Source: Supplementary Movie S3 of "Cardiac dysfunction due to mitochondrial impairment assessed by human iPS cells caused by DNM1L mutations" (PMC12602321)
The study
The authors made induced pluripotent stem cells from two children with DNM1L mutations (patient 1, p.Leu406Ser; patient 2, p.Thr586Lys) and from a healthy control, and turned them into heart muscle cells. DNM1L encodes Drp1, a protein involved in mitochondrial division. They examined mitochondria, calcium and beating.

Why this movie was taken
It is one of 15 movies of beating cell cultures, apparently three cell lines (control, patient 1, patient 2) at five conditions: before isoproterenol, then 0.03, 0.1, 0.3 and 1.0 µM. Isoproterenol was used to induce tachycardia; each dose was applied for 5 min before filming. The frames carry no label for line or dose. By file order this may be control cells at 0.1 µM, or patient 2 cells before the drug; this is unsure. Single-panel, unstained phase-contrast video, 4× objective, SI8000 motion-imaging system, recorded at 150 frames/s for 10 s; the file has 300 frames and no printed clock. Scale bar 200 µm.

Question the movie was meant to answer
How do the cells move as they beat (rate, contraction speed, relaxation speed) in this condition, for comparison with the other lines and doses?

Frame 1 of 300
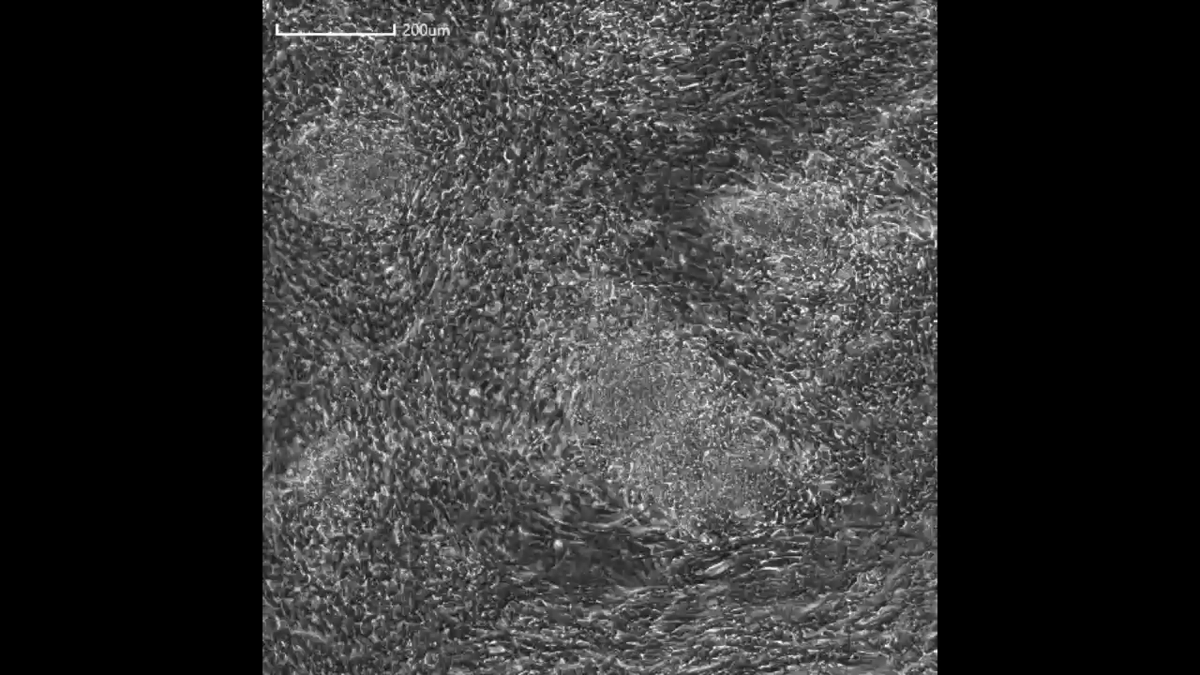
Heart muscle cells made from induced pluripotent stem cells form this confluent sheet, and their beating is what the film will measure. In such cultures generally, some cells depolarise spontaneously and gap junctions pass the action potential to their neighbours. Calcium enters and triggers further release from the sarcoplasmic reticulum, so sarcomeres shorten; SERCA and the sodium–calcium exchanger then clear the calcium and the cells relax. Both myosin and SERCA consume ATP, so faulty Drp1, which impairs mitochondrial division, could plausibly alter contraction or relaxation. Isoproterenol, through β-adrenergic receptors, cAMP and PKA, normally quickens pacing and calcium reuptake; whether these cells have received it, and which line they are, is uncertain.

The sheet is continuous, with no large gaps, so it could couple mechanically and electrically, but it is not uniform. Elongated cells run roughly parallel along the lower edge and in the upper right, whereas most others are short and poorly aligned, as expected of immature cardiomyocytes without a guiding substrate. Several paler, finely granular patches are probably thicker, multilayered clusters; non-muscle cells may also be present, since nothing here marks cell type. One still cannot show whether the sheet is resting or mid-beat; displacement in later frames must reveal that.

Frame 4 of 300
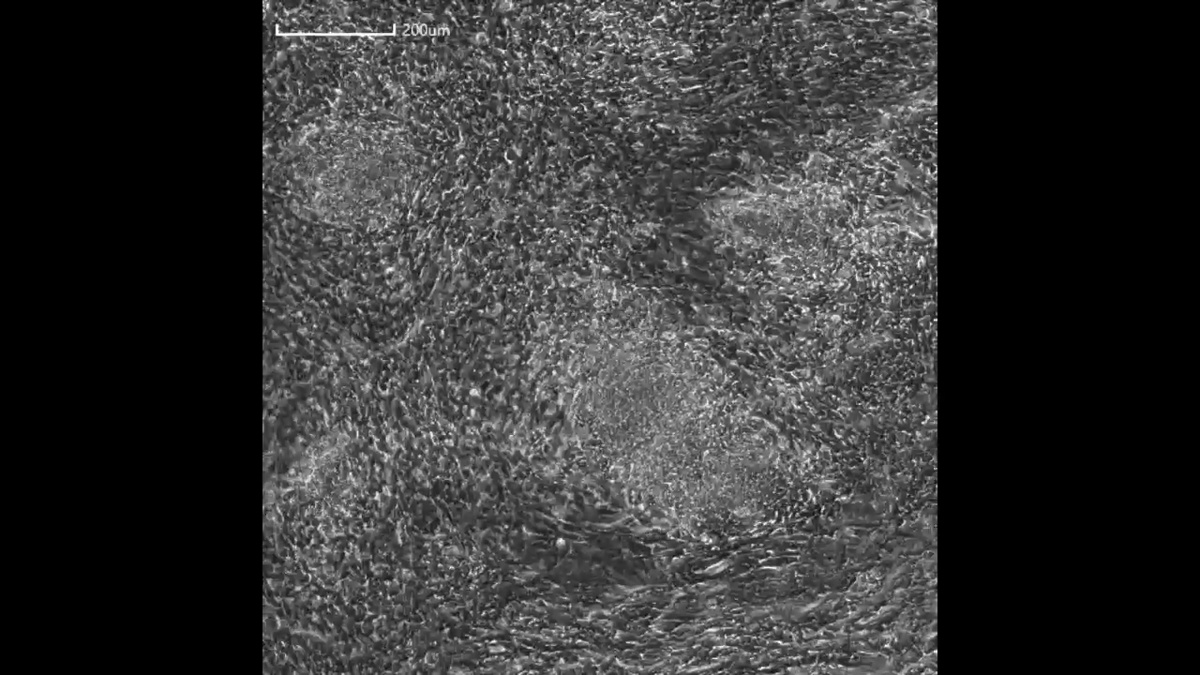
The sheet is probably starting a contraction. Over about a tenth of a second (assuming 300 frames span the 10 s), cells around the junction of the two large granular clusters shift by about 5 µm. They hold nearly still at first, and most of the displacement comes in the final step. Cells above the junction move down and toward the right-hand cluster, and the tip of that cluster is pulled down with them by about 4 µm. The round cell below the central cluster moves about 5 µm toward it and slightly up, whereas cells to the right of this cluster move a little up and back toward it. The cores of both clusters, the elongated cells along the lower edge and most cells toward the left margin shift only 1–2 µm.

This converging pattern, with opposed directions on different sides of the central cluster, suggests active shortening pulling on mechanically linked neighbours, rather than stage drift, which would carry everything one way. The sheet was therefore probably near rest in frame 1. Calcium-activated cross-bridge cycling is the likely driver, but neither calcium nor voltage is visible. Moving cells could be shortening or merely being towed, so this does not yet locate a pacemaker. Rate and relaxation cannot be judged from one onset.

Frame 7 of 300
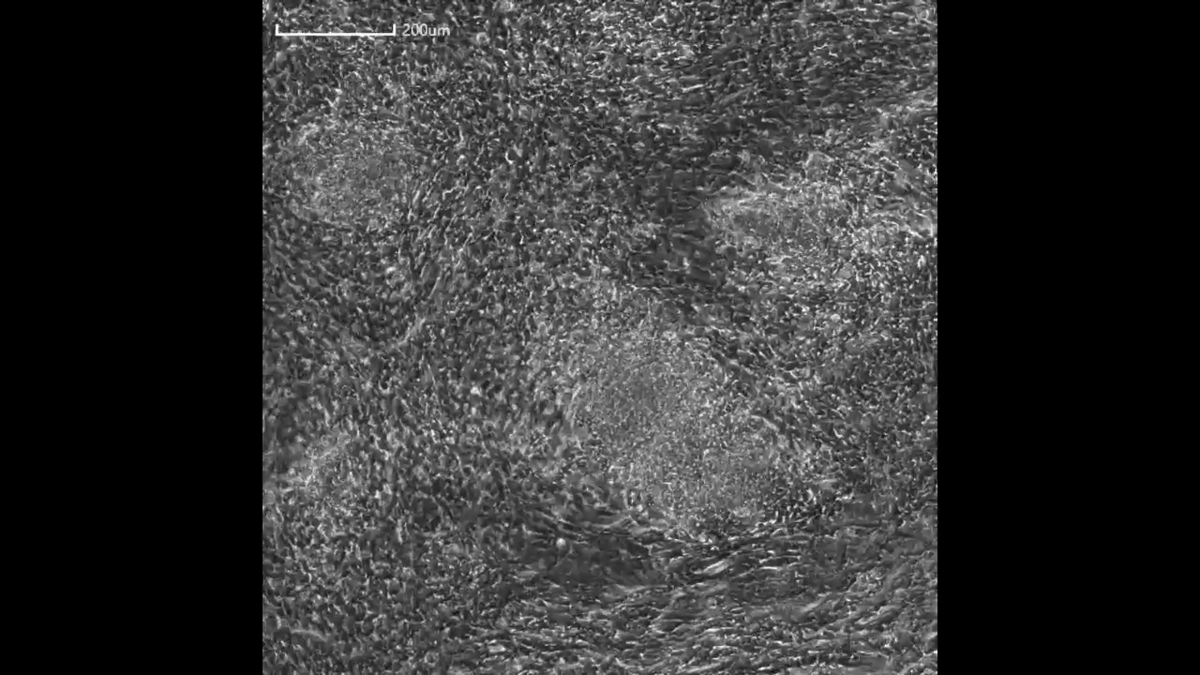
The sheet completes its contraction and has just turned toward relaxation. Cells between the two large clusters move further after frame 4, from about 5 to 7 µm from rest, peak at frames 5–6 and have already given back roughly a fifth of that by frame 7. The round cell below the central cluster does the same, peaking near 7 µm and starting to return. Shortening therefore lasts only about a tenth of a second.

Cross-bridge force probably balances the elastic pull of stretched cells and matrix only briefly at this peak, before falling calcium lets myosin detach. The cells do not share one time course. The bright cell to the left of the round cell is still being carried 2–3 µm inward and upward while the round cell is returning, so it may be towed by neighbours, or its own contraction may peak later. Most of the relaxation is still to come.

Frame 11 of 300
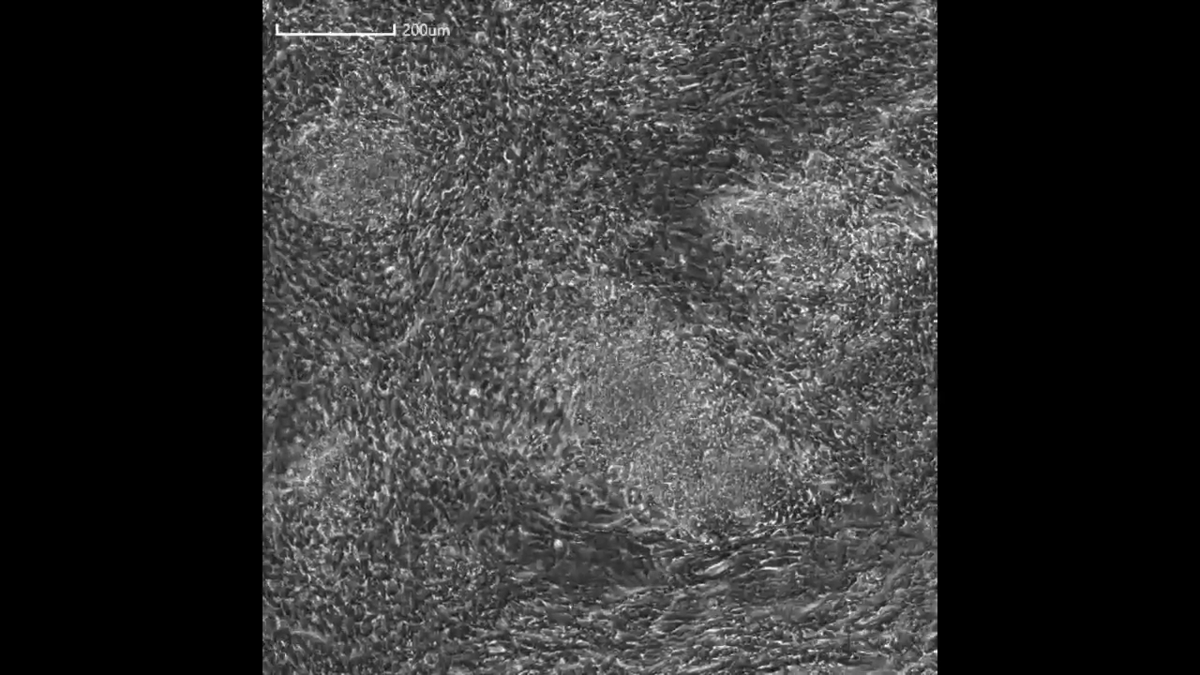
The cells around the central cluster now relax, completing the return that had just begun at frame 7. The cells between the two large clusters, which had moved down and toward the right-hand cluster during shortening, go back by about 5 µm. The round cell below the central cluster moves outward and slightly down by about 5 µm, and the bright cell on its left goes back about 2–3 µm, lagging the others. The return is graded: about half the peak displacement remains at frame 8, a quarter at frame 9, and almost none at frame 11. Every region comes back to its starting place, so this is recoil rather than drift.

Relaxation is visibly slower than the shortening before it. Calcium is probably being cleared by SERCA and the sodium–calcium exchanger, letting cross-bridges detach while stretched neighbours, titin and matrix recoil. Faster PKA-driven calcium reuptake would speed this phase, but one return cannot show whether isoproterenol is present.

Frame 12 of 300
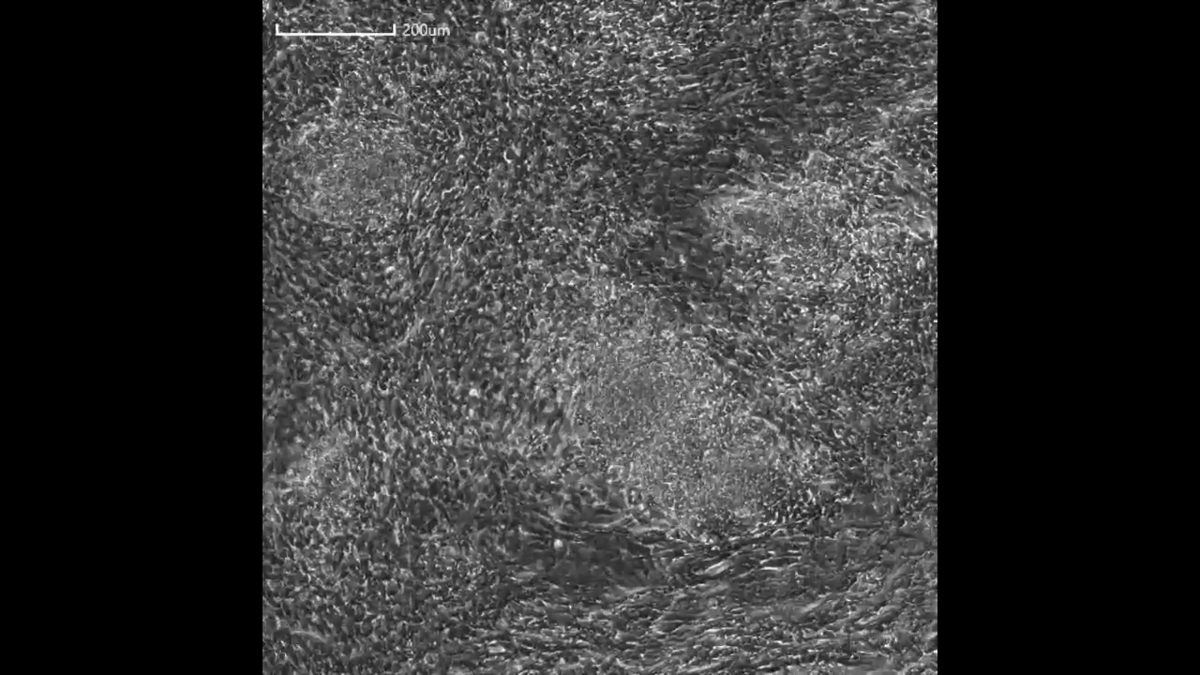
The sheet does not visibly move over this single step of about 0.03 s. Cells between the two large clusters keep the positions they regained during relaxation, as do those at the tip of the right-hand cluster and the round cell below the central one. Any remaining recoil is therefore too small to resolve here.

This fits cells at or near their resting length, with most cross-bridges probably detached and the stretched matrix and neighbours having given back most of their elastic pull. A slow tail of relaxation could still be under way, since late calcium removal would move the cells very little per frame, and video compression can hide such small shifts. One still step therefore cannot show that relaxation is complete or how long the rest lasts. The next inward shift will be needed to measure the beat interval.

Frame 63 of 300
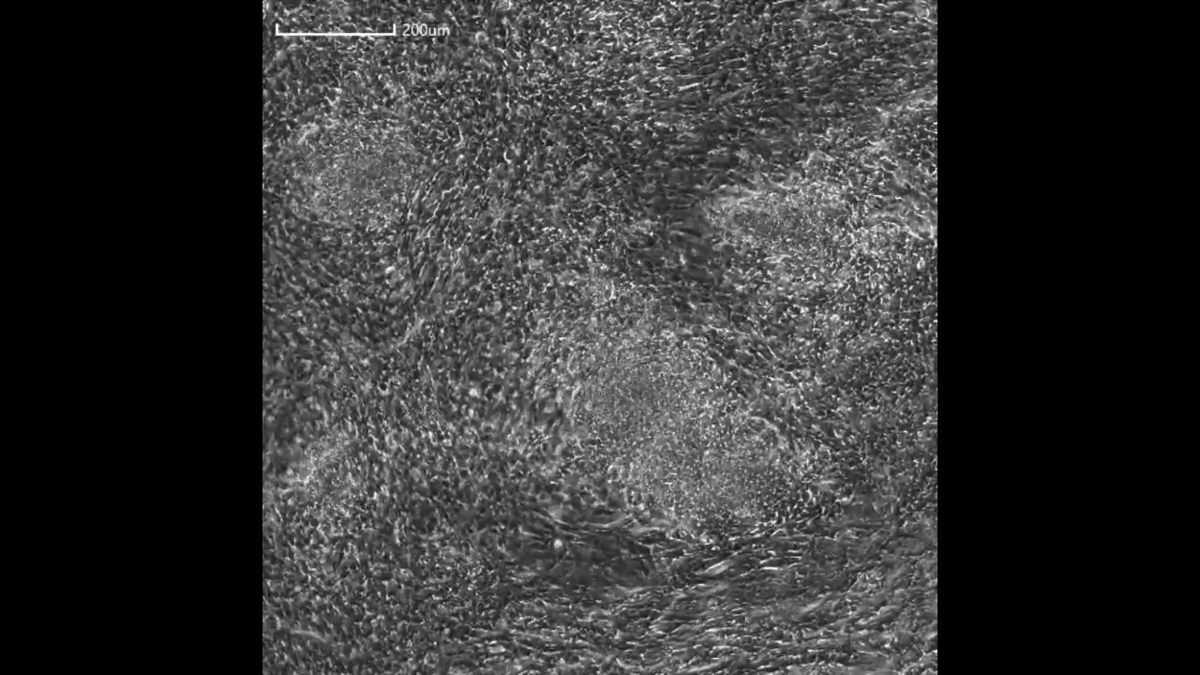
The sheet keeps beating with the same pattern of movement, and its cells come back to the same resting positions. Four more contractions begin, near frames 16, 29, 42 and 55, about 12.7 frames or 0.42 s apart. In the latest, the cells are still at frame 53, are drawn in by about 5 µm at 55, peak at 56–57, and return gradually until about 62. The landmarks then match frame 12, supporting that frame as near rest. During the contraction that begins near frame 16 the recording freezes and smears, so its apparently prolonged shortening and incomplete return should not be read as impaired relaxation; the next beat still arrives on time.

Each beat takes a little over 0.2 s, leaving a rest between contractions. The rate is about 142 beats/min if 300 frames span 10 s; playback at 150 frames/s would imply an implausible 700. The same sheet, recognisable by its clusters, beats only about 49 and 53 times per minute in Movies S1 and S2. Isoproterenol acting through cAMP and PKA is therefore the likely reason for the fast rate here, rather than inherently rapid pacing. Calcium clearance evidently suffices for the cells to relengthen before the next beat.

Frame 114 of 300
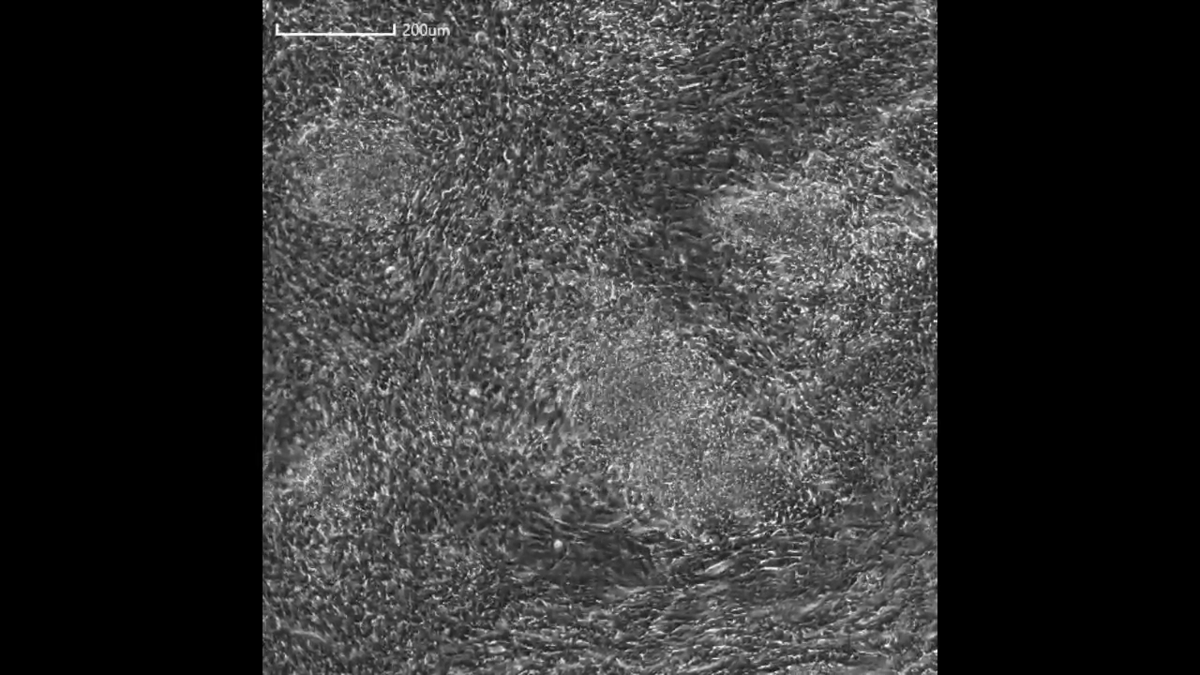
The sheet keeps beating at a steady rate, and its cells show no sign of staying shortened between beats. Contractions begin near frames 67, 80, 93 and 105, and each draws the cells between the two large clusters in by about 6.5 µm on average. In the latest beat these cells are still at rest at frame 104. By frame 106 they have moved about 5 µm, while the round cell below the central cluster shifts inward and slightly up. They peak at 107–108, are already returning at 109 and reach rest by about 113. At frame 114 these landmarks match frame 63.

The gaps all lie within about a tenth of a frame of 12.7 frames, or 0.42 s, giving about 142 beats/min on the 10 s assumption. This regularity suggests a single stable driver, either one pacemaker or a re-entrant wave circling beyond this field; other hiPSC heart cell sheets conduct at about 0.2 m/s (PMC7511828), which would cross this field in some 6 ms, too fast for these frames to show a direction. Full relengthening suggests that calcium removal and ATP supply keep pace with the rate, but passive recoil also contributes, and a few seconds cannot reveal slow energy failure.

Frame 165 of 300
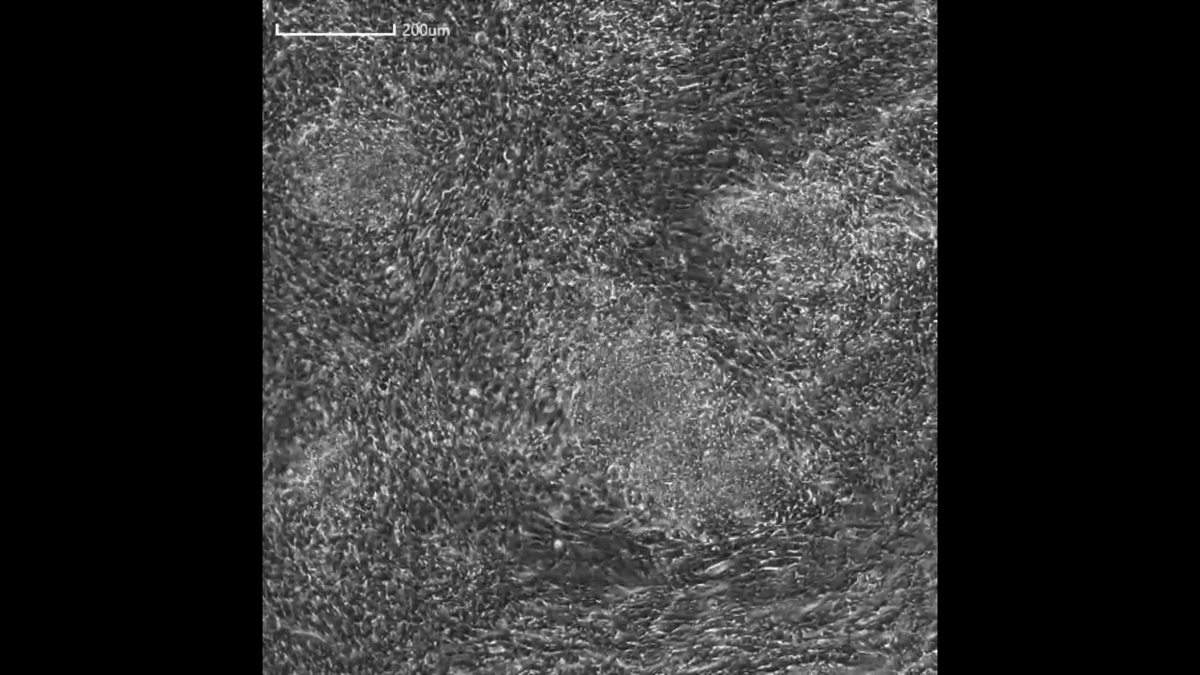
The sheet keeps its rhythm, and its cells still relengthen fully between beats. Contractions begin near frames 118, 131, 144 and 156. In the latest, cells between the two large clusters are at rest at frame 154, drawn well in by 157 and furthest displaced at 158–159, while the round cell below the central cluster moves inward. About two-thirds of the displacement remains at 160, a fifth at 162, and rest is reached by about 164. At frame 165 the landmarks again match frame 114.

All four intervals stay close to 0.42 s and the four contractions reach the same extent within a few per cent. The unchanged sequence suggests that the timing of calcium release and clearance is stable, although calcium itself is not seen. If isoproterenol is present, its effect has probably plateaued, as 5 min of exposure would allow.

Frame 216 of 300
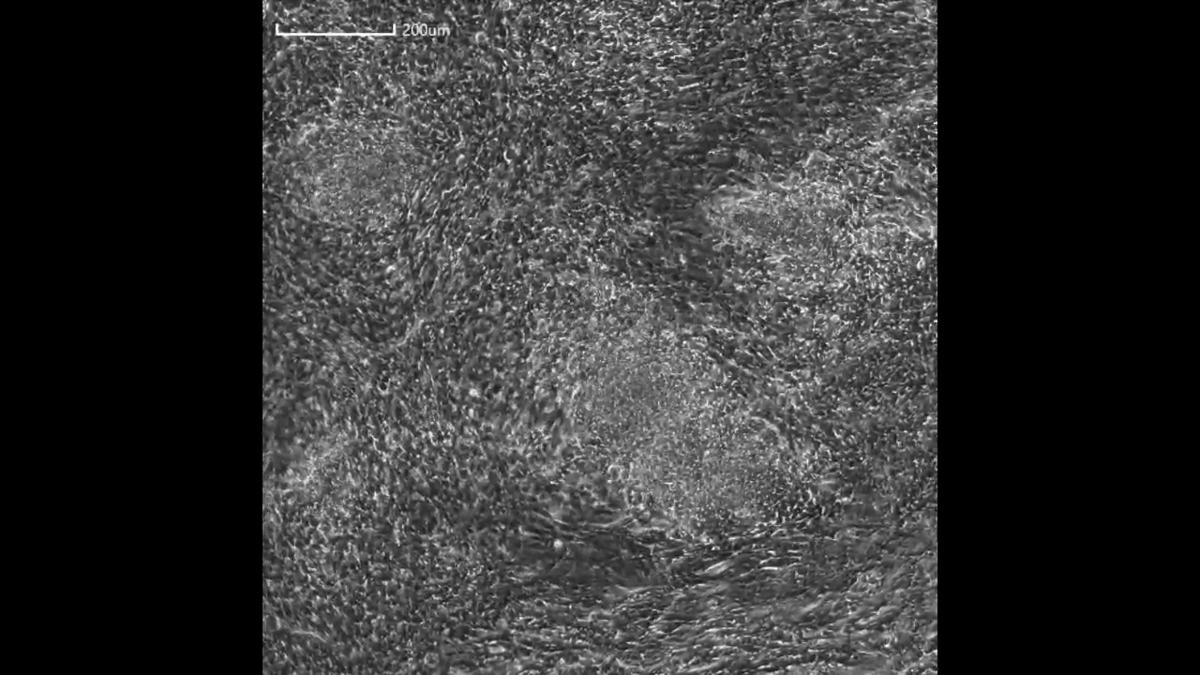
The sheet keeps contracting and relengthening on the same schedule, with no visible drift in the resting state of its cells. Contractions begin near frames 169, 182, 194 and 207. In the latest, cells between the two large clusters are at rest through frame 206, drawn in by about 5–6 µm at 208 and furthest displaced at 209, as the round cell below the central cluster shifts inward. They are already returning at 210–211 and near rest by 214. At frame 216 the landmarks match frame 165.

The rate of about 142 beats/min on the 10 s assumption has now held across 16 cycles. Successive contractions reach 6.4–6.6 µm with no strong–weak pattern, so the beat-to-beat alternation that fast pacing can cause when calcium handling is strained is not visible. Such repeatability suggests that calcium release and removal return to nearly the same state on every beat, though movement is only an indirect report of calcium.

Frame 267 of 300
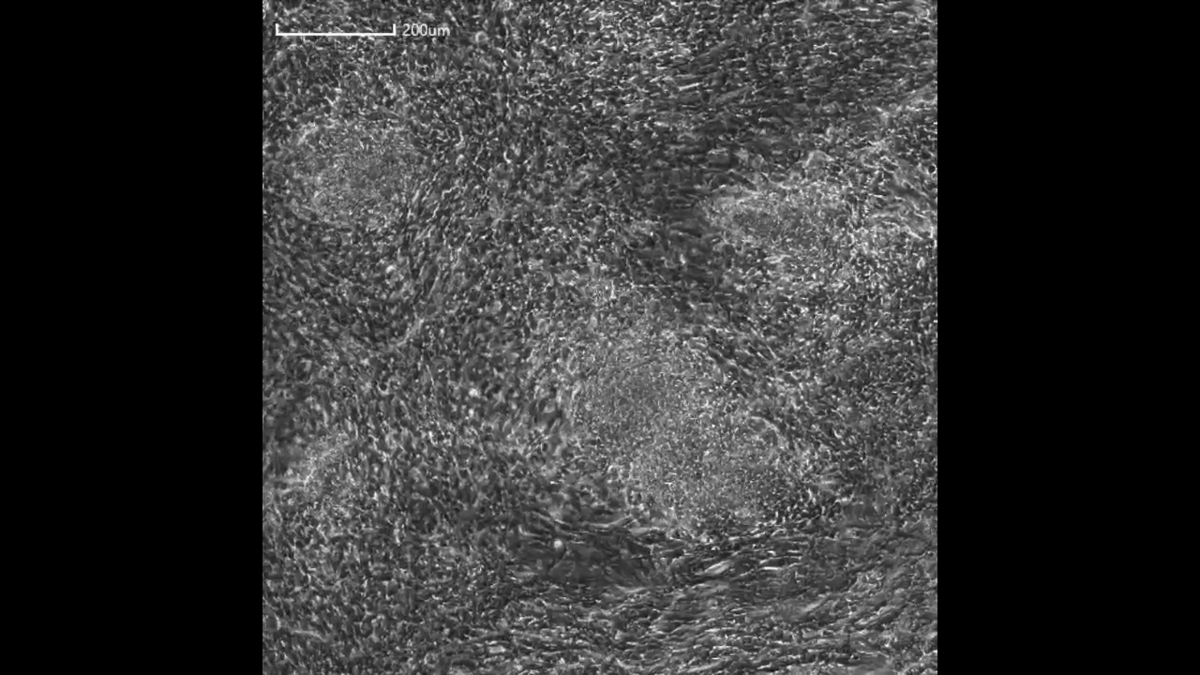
The sheet is still beating on the same schedule and relengthening between beats, with no visible slowing or accumulated shortening. Contractions begin near frames 220, 233, 245 and 258. In the latest, cells between the two large clusters are at rest at frame 256, clearly drawn in by 259, furthest displaced at 260, about half-way back at 262 and near rest by 265. At frame 267 they and the round cell below the central cluster match frame 216.

The rhythm has now held for 20 cycles, near 142 beats/min on the 10 s assumption, with neighbouring contractions of equal extent. Excitation, calcium removal and ATP supply evidently sustain this rate for several seconds, but that neither identifies the line nor excludes a subtler Drp1 effect. Because successive beats are caught at different moments, overlaying them resolves the cycle more finely than one beat does: shortening takes about 0.06 s from 10% to 90%, relaxation about 0.10 s. Cross-bridge attachment thus moves the tissue faster than calcium removal and recoil return it. Exact speeds still need the original 150 frames/s recording.

